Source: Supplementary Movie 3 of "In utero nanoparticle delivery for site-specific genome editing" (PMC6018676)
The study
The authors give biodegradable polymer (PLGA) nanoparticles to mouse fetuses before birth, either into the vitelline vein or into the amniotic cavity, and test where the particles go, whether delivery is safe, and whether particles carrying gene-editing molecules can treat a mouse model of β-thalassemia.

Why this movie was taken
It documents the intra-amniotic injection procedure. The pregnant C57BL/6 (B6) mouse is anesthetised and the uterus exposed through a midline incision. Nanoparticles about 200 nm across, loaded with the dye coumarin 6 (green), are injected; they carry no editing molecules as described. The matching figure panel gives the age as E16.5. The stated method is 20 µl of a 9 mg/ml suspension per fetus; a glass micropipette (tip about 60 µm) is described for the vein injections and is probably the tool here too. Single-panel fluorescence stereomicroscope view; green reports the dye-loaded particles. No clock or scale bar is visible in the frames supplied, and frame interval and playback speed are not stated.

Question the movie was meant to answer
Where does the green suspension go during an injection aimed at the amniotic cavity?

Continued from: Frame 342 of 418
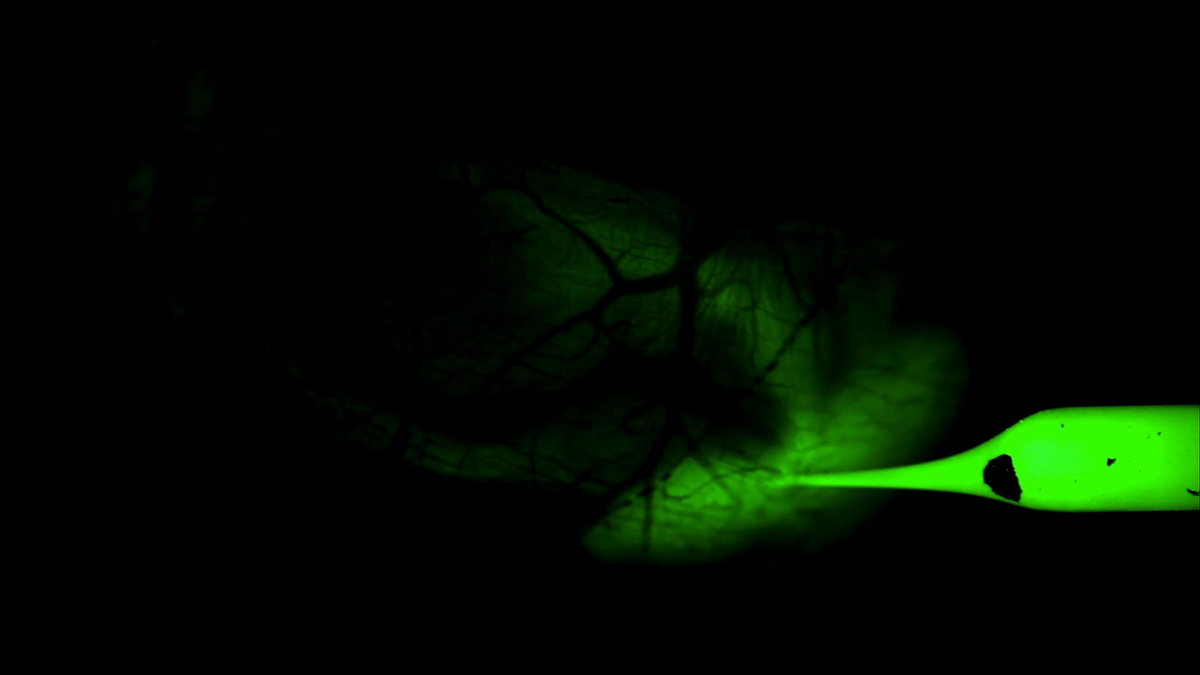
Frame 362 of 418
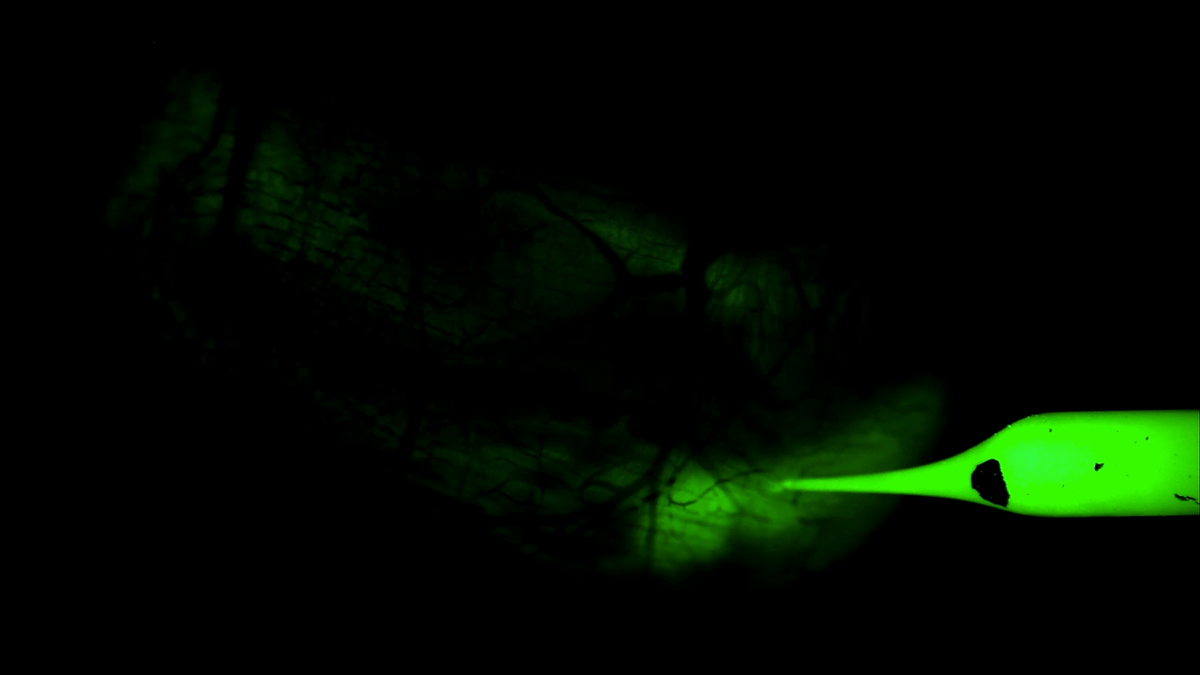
The particle suspension now reaches the opposite end of the conceptus, so the fluid space it occupies appears continuous along most of the visible length. The dye-poor zone first widens beneath the large vessel, then is partly broken up by returning patches toward the lower margin. Distant patches brighten, slowly at first and much faster after about frame 350, into a broad area crossed by a fine vessel mesh and thicker dark trunks. Meanwhile the lobe beside the taper and the area above it lose most of their signal.

Loss near the tip with gain far away suggests that suspension is being displaced around the fetus, probably as a fetal part presses against the wall. Displacement along this face is only part of it, because the far gain makes up roughly a quarter of the loss and total detectable signal falls by about 30%. The rest has probably moved deeper or behind the fetus, where tissue hides it, or been diluted. The larger branching vessels largely keep their arrangement, and finer ones fade as the dye behind them leaves, which again favours movement beneath the wall.

This reach suits the amniotic cavity, though a space between membranes is still possible. The vessels remain dark, and no dye can be assigned to fetal airway or gut.

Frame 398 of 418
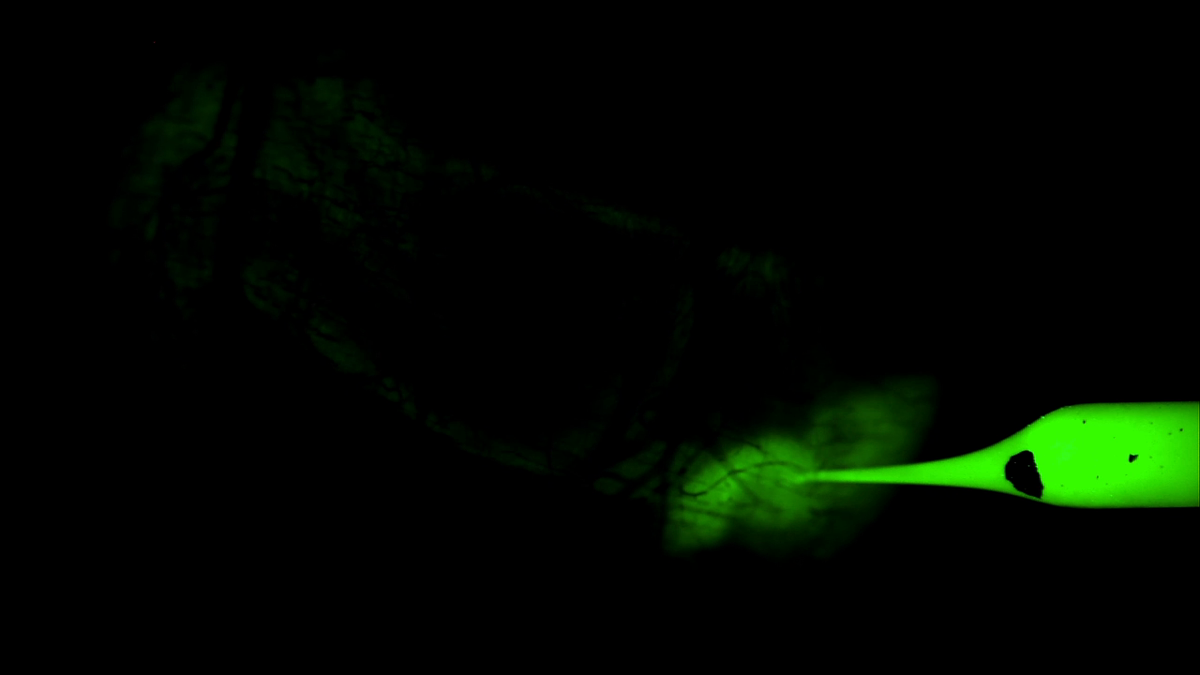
The particle suspension is draining from the film over the middle of the conceptus and remains mostly as a thin rim around a large, rounded, dye-poor body. The central film goes first and quickly, taking the silhouettes of the overlying vessels with it. A curved band near the tip and a narrow strip along the lower margin then emerge slowly. The fetal trunk or head is probably pressed against its coverings, leaving fluid only in the gutters around it. This is the clearest fetal-like outline so far and favours the amniotic cavity, though fluid between membranes could still trace it.

As the central film drains, the most distant patches keep brightening, by about a third up to frame 375, which fits some of it being squeezed toward the far end. They then dim below their starting level, so the end-to-end shift is not sustained. Some suspension has probably moved behind the fetus, where tissue hides it, or been diluted.

The entry-side pool persists, and its lobe above the taper brightens as the glass draws back late on. The pool's inner edge follows, so the wall probably still grips the pipette. No leak or vascular filling appears.

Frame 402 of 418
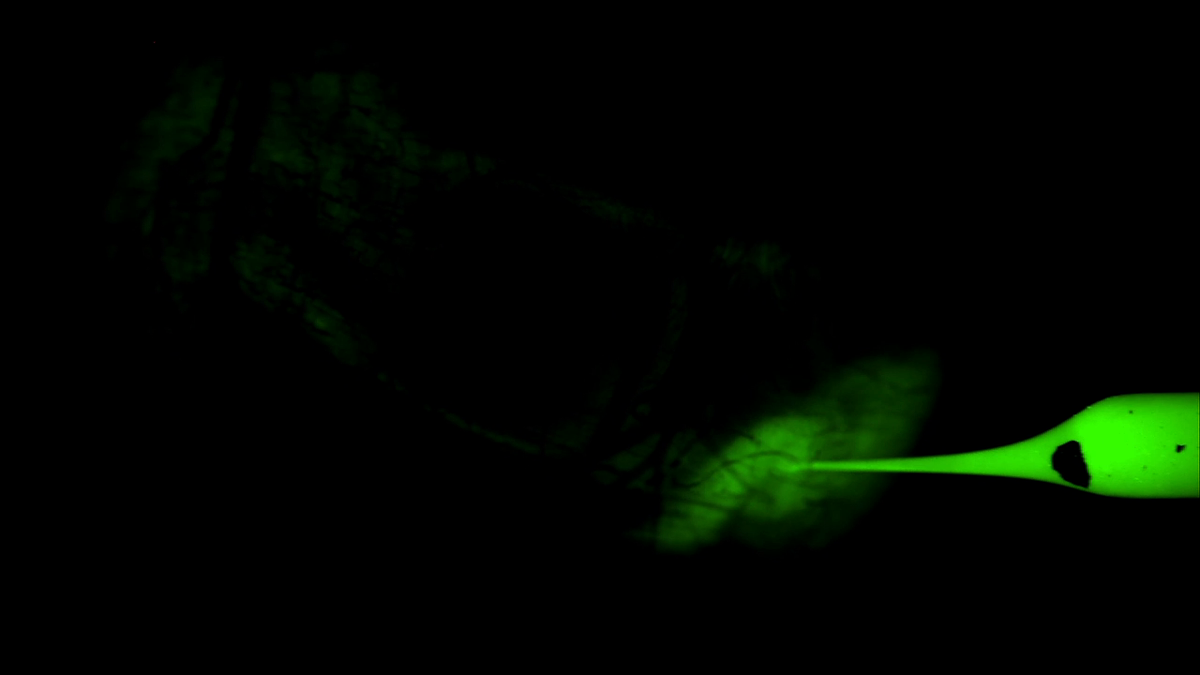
The pipette is now sliding out of the conceptus while the particle suspension stays behind. The glass backs away steadily, yet the visible end of its taper stays near the same vessels, so more taper is exposed. If tissue hides the true tip, as I inferred earlier, the buried part is being drawn out through the puncture. The grip I described at frame 398 is therefore slipping, although some hold probably remains: the entry-side pool tilts and lengthens, with its upper lobe rising and its lower end drawing into a point, as if the wall were being pulled with the glass. Residual inflow could also enlarge the lobe.

The dye-poor, probably fetal body keeps its outline. The rim along its lower margin thins slightly, while the distant patches only shift a little. No dye tracks along the exposed glass, so no leak is visible, but the tip is not yet clear of the tissue and the puncture's seal remains untested.

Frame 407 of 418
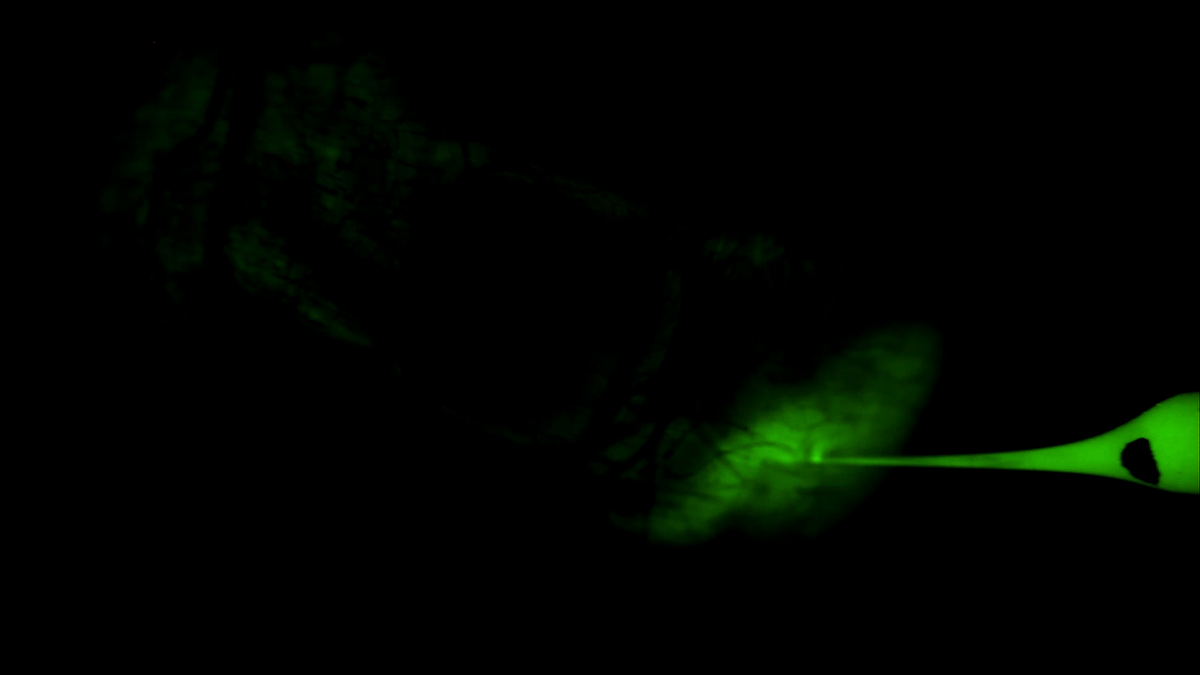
The pipette keeps withdrawing, and its tip is probably nearing the puncture. The glass backs away steadily while its visible end moves much less, so more buried taper is being exposed. A small bright focus sharpens where the taper meets the tissue, with fine dark vessels around it. This could be the tip rising to a shallower depth, suspension held at the puncture, or a pucker in the wall. The pool's upper lobe lifts more than the rest of the conceptus and brightens, consistent with the wall still being tugged.

The suspension inside the taper dims steadily as the glass comes out and becomes uneven by the end, while the shaft behind it dims much less. Clear fluid may be entering the tip again as injection pressure falls, as I suggested at frame 59, so residual inflow now looks less likely. Glass rising out of focus could also lower the signal, but would not readily make it streaky.

The rim along the probable fetal body's lower margin nearly disappears, suggesting its thin fluid film is being squeezed or redistributed. The main pool stays beneath the vascular layer, and no dye spreads along the exposed glass.

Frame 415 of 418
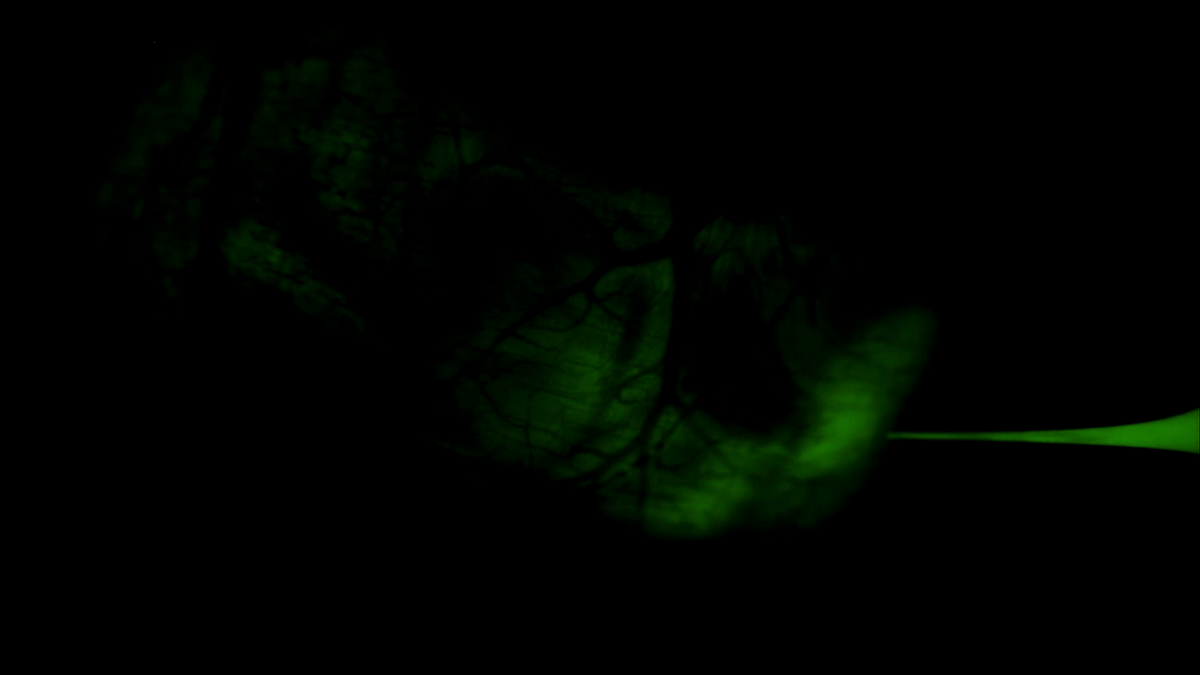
The pipette tip comes free of whatever held it, and the particle suspension stays in the conceptus. The bright focus at the tip vanishes at frame 408, and in that same frame the whole conceptus, near and far from the puncture, jumps back away from the glass. A held wall letting go would do this. From about frame 409 the visible end retreats in step with the glass and more taper shows than at any earlier time, so this is probably the true tip. It stops at the pool's outer edge. No plume or streak follows it, so there is no detectable leak so far, perhaps because the muscular uterine wall closes around the puncture. Because the tip never visibly clears the conceptus, full exit is not shown. Streaky dimming inside the taper again suggests clear fluid entering.

The film over the probable fetal body starts to refill in the same frame as the release, while the glass is still moving, first beside the large vessel and then farther away, making the vessel tree's silhouette reappear. Meanwhile a rounded dye-poor zone opens between that vessel and the pool, which becomes a crescent. Recoil of the released wall is the best guess for the start of this flow, and a fetal part shifting toward the entry side could open the dye-poor zone. This mobility again favours the amniotic cavity without excluding a space between membranes. The vessels remain dark.

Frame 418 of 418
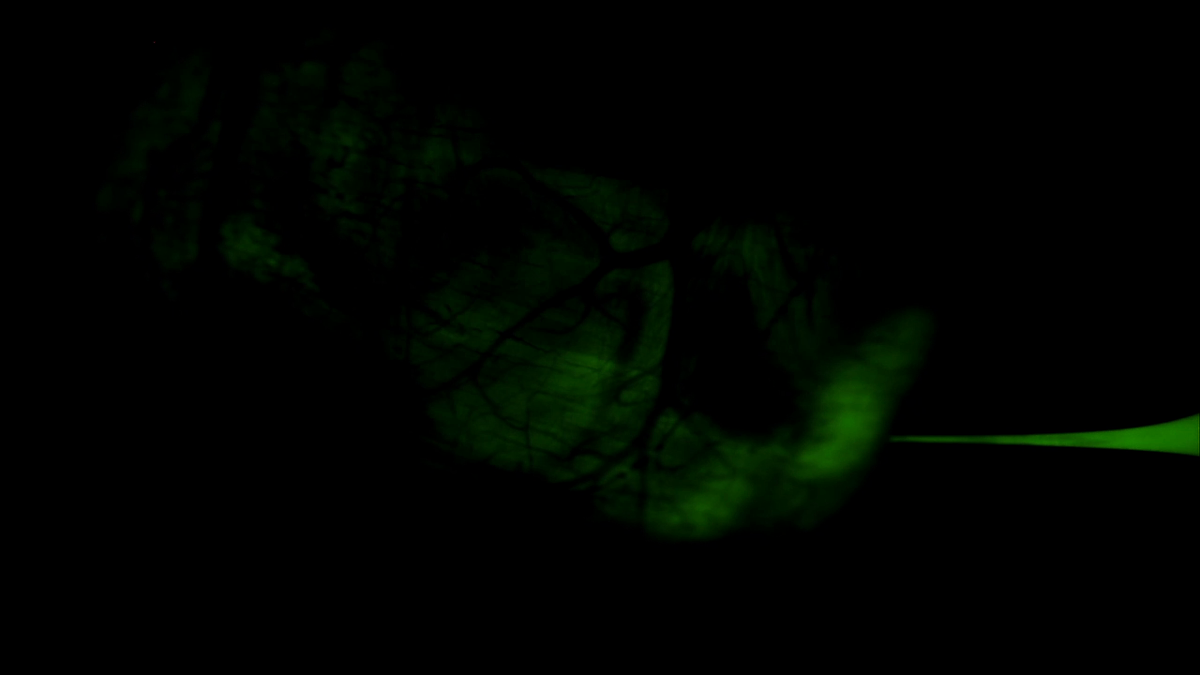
The particle suspension keeps spreading through the thin film over the probable fetal body, although the pipette is nearly still and its tip lies at the pool's outer edge. The film advances steadily past the large vessel tree toward the distant patches and reveals more fine dark vessels. Its area grows by about a fifth and its brightest part does not fade, while the entry-side pool dims by about a tenth. This fits existing suspension being passed from the pool into the film as the wall relaxes after the pull or the fetus settles, rather than fresh injection. The distant elongated patch holds its brightness.

The rounded dye-poor zone persists inside the crescent-shaped pool, so a fetal part probably still presses there. No plume appears at the puncture, although the tip still does not visibly separate from the conceptus.

The movie ends with suspension retained in a broad, mobile fluid space, still spreading, and the vessels dark. Amniotic delivery is the best reading, though the membranes, cellular uptake and later retention remain unseen.

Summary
The mouse fetus lies in fluid inside the amnion, yolk sac and uterine wall, so injected particles move with that fluid, and fetal or wall movement can redistribute them. No clock is visible, so times are frame numbers. Dye stayed in the pipette at frame 7. The suspension fell back up the glass by 59 and held steady at 111, so nothing had visibly been delivered. By 163 it was pooling beneath a vascularised layer, and by 217, after filling quickened from about 200, it extended under the pipette's entry point. From 234 to 286 a thin film passed beyond the large vessel, spread widely and faintly reached the far end, then mostly faded. It refilled by 342 and lit the far end strongly from 362 to about 375. By 398 it had thinned to a rim around a rounded, dye-poor body, probably the fetus. The pipette then withdrew. At 408 the conceptus recoiled and the film began to refill, and it was still spreading at 418, with a second dye-poor zone inside the entry-side pool. Overlying vessels stayed dark.

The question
The movie answers this partly. The suspension enters a broad, connected fluid space beneath the vascular layer, first as a local pool (163–217), then as a film reaching far from the tip (286, 342–375). The rim around a probable fetal body (398) and the repeated emptying and refilling (286–418) make amniotic delivery the best reading. Vascular delivery looks different: in the paper's vitelline-vein movie the vessels themselves light up as branching lines, whereas here they stay dark. Blood absorption could still hide a little dye, since large vessels in the paper's circulation movie look mostly dark even with bright specks in them. No leak is visible through 418, but the tip never clearly separates from the tissue. The amnion is unseen, so a space between amnion and yolk sac remains possible. Airway, gut, cell uptake and later retention are not shown, although in other work ink placed in the mouse amniotic cavity at E17.5–E18.5 was found in stomach and lungs after 30 minutes (PMC4742865).

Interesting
1. The film empties and refills repeatedly (286, 342, 398, 418) while overlying vessels sometimes barely move. Detectable signal outside the glass falls by about half between 342 and 398, then partly returns by 418, so dilution or bleaching alone cannot explain it; some dye probably moves where tissue hides it. Fetal movement may stir the fluid, but uterine contraction could too, since rabbit uteri contract in patches over each fetus (PMC6882407), and handling clearly can: the last refilling starts in the frame where the conceptus recoils (408). Confidence that fluid is displaced: high; in the cause of the earlier cycles: low. Test: combine ultrasound with dye imaging, with and without uterine relaxation or fetal paralysis.

2. The suspension remains uneven at 418, with a bright entry-side pool and dye-poor contact zones. Fetal surfaces may initially receive different particle doses. Confidence: moderate for uneven spread, low for unequal exposure, since depth and tissue also affect brightness. Test: section conceptuses at several times and measure particles on skin, mouth, airway and gut.

3. The suspension retreats up the glass around apparent entry (59), and the taper dims again during withdrawal (402–415). Cavity pressure may push clear fluid into the tip, but suction or capillarity could do the same, and focus may add to the later dimming. Confidence: low. Test: record pipette and amniotic pressure, and label the amniotic fluid beforehand.

